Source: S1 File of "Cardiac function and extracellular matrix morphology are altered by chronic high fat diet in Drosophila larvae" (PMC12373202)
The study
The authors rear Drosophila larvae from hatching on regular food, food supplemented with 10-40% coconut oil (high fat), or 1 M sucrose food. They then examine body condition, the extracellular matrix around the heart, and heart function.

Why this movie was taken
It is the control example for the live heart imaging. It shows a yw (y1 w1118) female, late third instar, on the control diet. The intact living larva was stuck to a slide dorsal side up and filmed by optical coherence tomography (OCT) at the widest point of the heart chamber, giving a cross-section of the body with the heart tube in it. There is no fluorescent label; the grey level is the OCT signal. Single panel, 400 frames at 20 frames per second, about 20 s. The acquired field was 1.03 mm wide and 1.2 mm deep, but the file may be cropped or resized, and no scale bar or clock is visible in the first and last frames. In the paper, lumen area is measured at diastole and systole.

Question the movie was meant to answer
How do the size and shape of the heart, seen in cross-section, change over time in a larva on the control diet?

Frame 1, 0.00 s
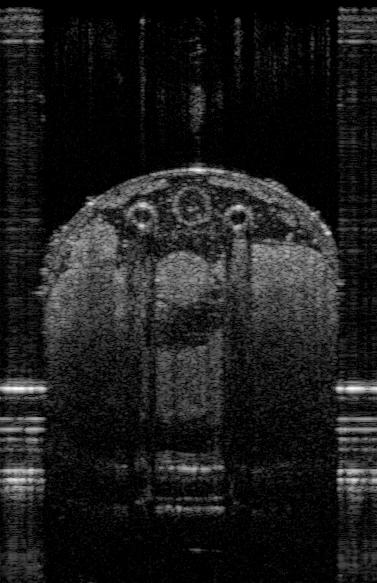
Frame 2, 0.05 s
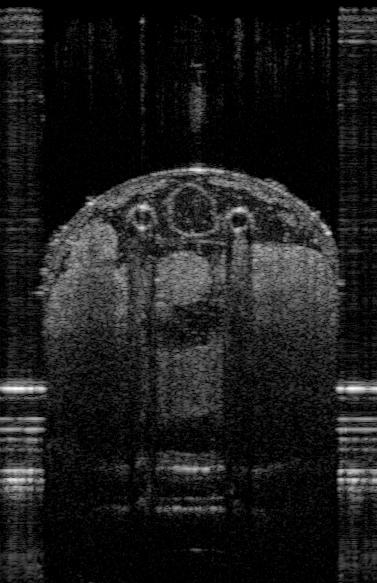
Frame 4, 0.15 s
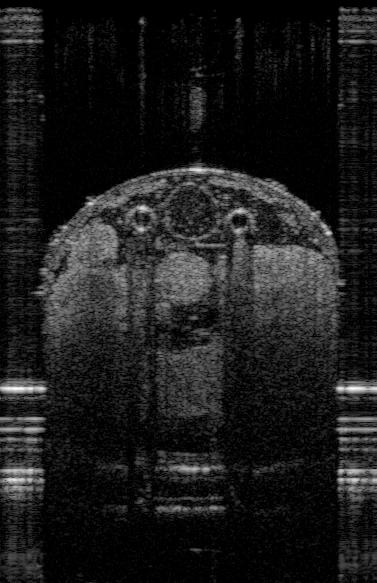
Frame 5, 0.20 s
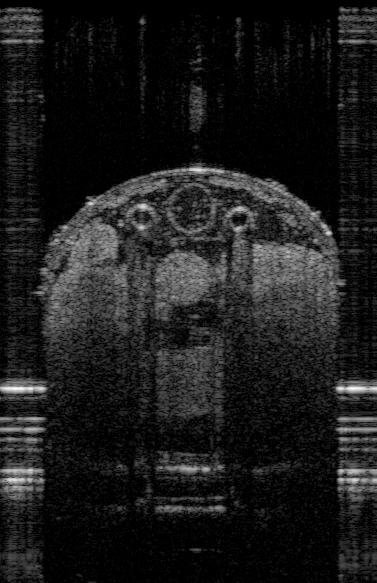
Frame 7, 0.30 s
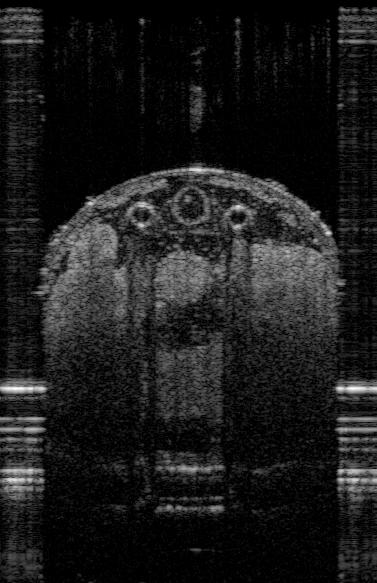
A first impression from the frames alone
The tracheae and a transverse strand swing with every heartbeat, suggesting a mechanically coupled unit. Seen: both tracheae descend as the heart fills and rise as it empties. The kymograph shows the oscillation of one trachea as a regular zigzag until it leaves the sampled line. The strand lies flat and sharp near the ventral wall at full opening (0.05, 2.86, 3.41, 6.82 s) and is fainter and separated from the wall at end-systole (3.66, 10.33 s), while the cuticle stays still. Known: larval alary muscles run internal to the dorsal tracheae, loop around tracheal branches and join the heart matrix. Inference: the strand may be alary muscle or pericardial matrix that couples the heart to the tracheae. If so, each beat would also move the airways, and diet-induced matrix stiffening could show up as altered tracheal motion. Hemolymph displacement is an alternative.

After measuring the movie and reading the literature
Fly larva airways bob with every heartbeat
In one intact control fruit fly larva, both main airways and a thin band beneath the heart sink as the heart fills and rise as it empties while the skin stays still; the band resembles the heart's known suspensory tissue, but whether it moves the airways is untested.

The cause of this motion is untested: no attachment was cut or labelled, and at 20 frames per second the lags cannot be ordered. The motion itself is real.

In the control larva the heart beats at 3.29 Hz, and both dorsal tracheal trunks sink as it fills and rise as it empties. The vertical swing is 3.3 px on the left and 4.1 px on the right, against a 0.7 px shuffled-phase null, roughly 7-8 um if the rows span the stated 1.2 mm. The cuticle does not follow the beat, and the gut beneath the heart moves only 0.6 px, which argues against body motion and an optical-path artefact. The airways mostly translate; lumen height changes by 0.7-1.2 px of 20.

Averaging by beat phase shows the strand throughout the cycle. At full filling it is flat and bright, about 5.5 px below the wall; at emptying it is arched, faint and 8-9 px away. It moves about 14 px, between the wall (19) and the tracheae.

Larval alary muscles are known to lie internal to the tracheae, join the heart matrix and loop around tracheal branches, so the strand is probably suspensory tissue (inference). The tracheae move mostly vertically, whereas a simple push from the changing heart area predicts mostly outward motion and a large shift of the gut that is not seen. That favours tissue coupling, but the model is flat and ignores flow along the body.

Several results go the other way. No junction is visible, and beside the right trachea the strand moves three times as far as the airway. After the larva shifts at 14 s, tracheal swing rises while measured strand swing falls. Strand and tracheal amplitudes do not rise together from beat to beat.

Clear bobbing occurs in 2 of 3 larvae. In the 20% fat larva both tracheae move 1-2 um with a still cuticle, but the fat body moves about 1 um too and the right trachea goes inward at filling. In the 40% larva the ventral wall drops about 10 um and heart area changes by about 4,100 um2, yet vertical tracheal motion is only 0.5-0.6 um, close to the cuticle's; the left trachea shifts sideways 1.2 um. With one animal per diet and different anatomy, this says nothing about diet.

The paper measures lumen area, rate and rhythm; I found no tracheal motion in it. The nearest precedent opened is mosquito larvae, whose heart-attached tracheoles move with each beat. What remains new is the measured bobbing of the main trunks, an anatomically expected motion. Tissue coupling as main driver: about 0.5; displacement: about 0.4.

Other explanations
Hemolymph displacement or direct push by the filling heart (about 0.4). For: down-and-outward motion at filling in the main movie; swing falls with distance (wall 19, strand 14, trachea 4, right fat body 1.3 px, cuticle still); nearby fat body also moves in S2; lag unresolved. Against: direction and size fit a simple area-driven push poorly in all three movies, though that model ignores flow along the body, and S2 and S3 differ in animal, anatomy and perhaps plane. Tethering and fluid may both act.
Whole-body motion or registration jitter (under 0.02 for main and S2): cuticle still. In S3 cuticle motion is comparable with tracheal motion, so it is not excluded there.
OCT path-length artefact (under 0.03): the tracheae lie beside the heart, and gut directly beneath it moves 0.6 px.
Strand as a reflection ghost of the ventral wall (under 0.05): different shape, wider than the wall, changing gap.
Strand as a transverse tracheal branch (about 0.05): no paired bright walls, dark lumen or shadow.
Strand as fat-body or other membrane (about 0.15): not excluded; gut wall is, since the gut top moves under 1 px.

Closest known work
PMC5027632 (passages opened), mosquito larvae: tracheoles of the tracheal tufts attached to the posterior heart move with each heartbeat, with a movie. Same: heartbeat moves respiratory tubes. Differs: mosquito, fine tufts directly attached at the heart terminus, no measurement in passages read.
PMC10822924 (passages opened), alary muscle review: larval alary muscles lie internal to dorsal tracheae, loop around main tracheal branches and deform strongly; their loss collapses the heart and relieves constraints on respiratory-system curvature; in Calliphora, systole elongates elastic fibres from alary muscles. Same: anatomical link. Differs: deformation is described in crawling; no tracheal swing per beat in passages read.
PMC3003684 (passages opened): OCT of Drosophila larval heart, suspension by alary muscles mentioned; no tracheal motion in passages read.
PMC13542457 (passages opened): mosquito cardiac matrix; no tracheal passage returned.
PMC3708815, PMC5936059, PMC4068974: abstracts only.
Bataille et al. 2020 was seen only through the review.
Left as new: the measured per-beat bobbing of the main dorsal trunks in an intact Drosophila larva, and the strand's cycle from flat to arched.

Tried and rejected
First heart contour jumped to body-wall muscle at diastole; its area, dorsal, width and mid-strand values were replaced by line-based tracking. Strand tracking left of about x=175 is contaminated by the heart wall and not used. Timing order was abandoned as below resolution. Beat-to-beat correlation is coarse at 6 frames per beat. My earlier statement that S3 tracheae move only as much as the cuticle was too strong: it holds vertically, but the left trachea moves sideways more than the cuticle. S3 has contrast-altered frames; 25 were excluded. No diet effect is claimed.

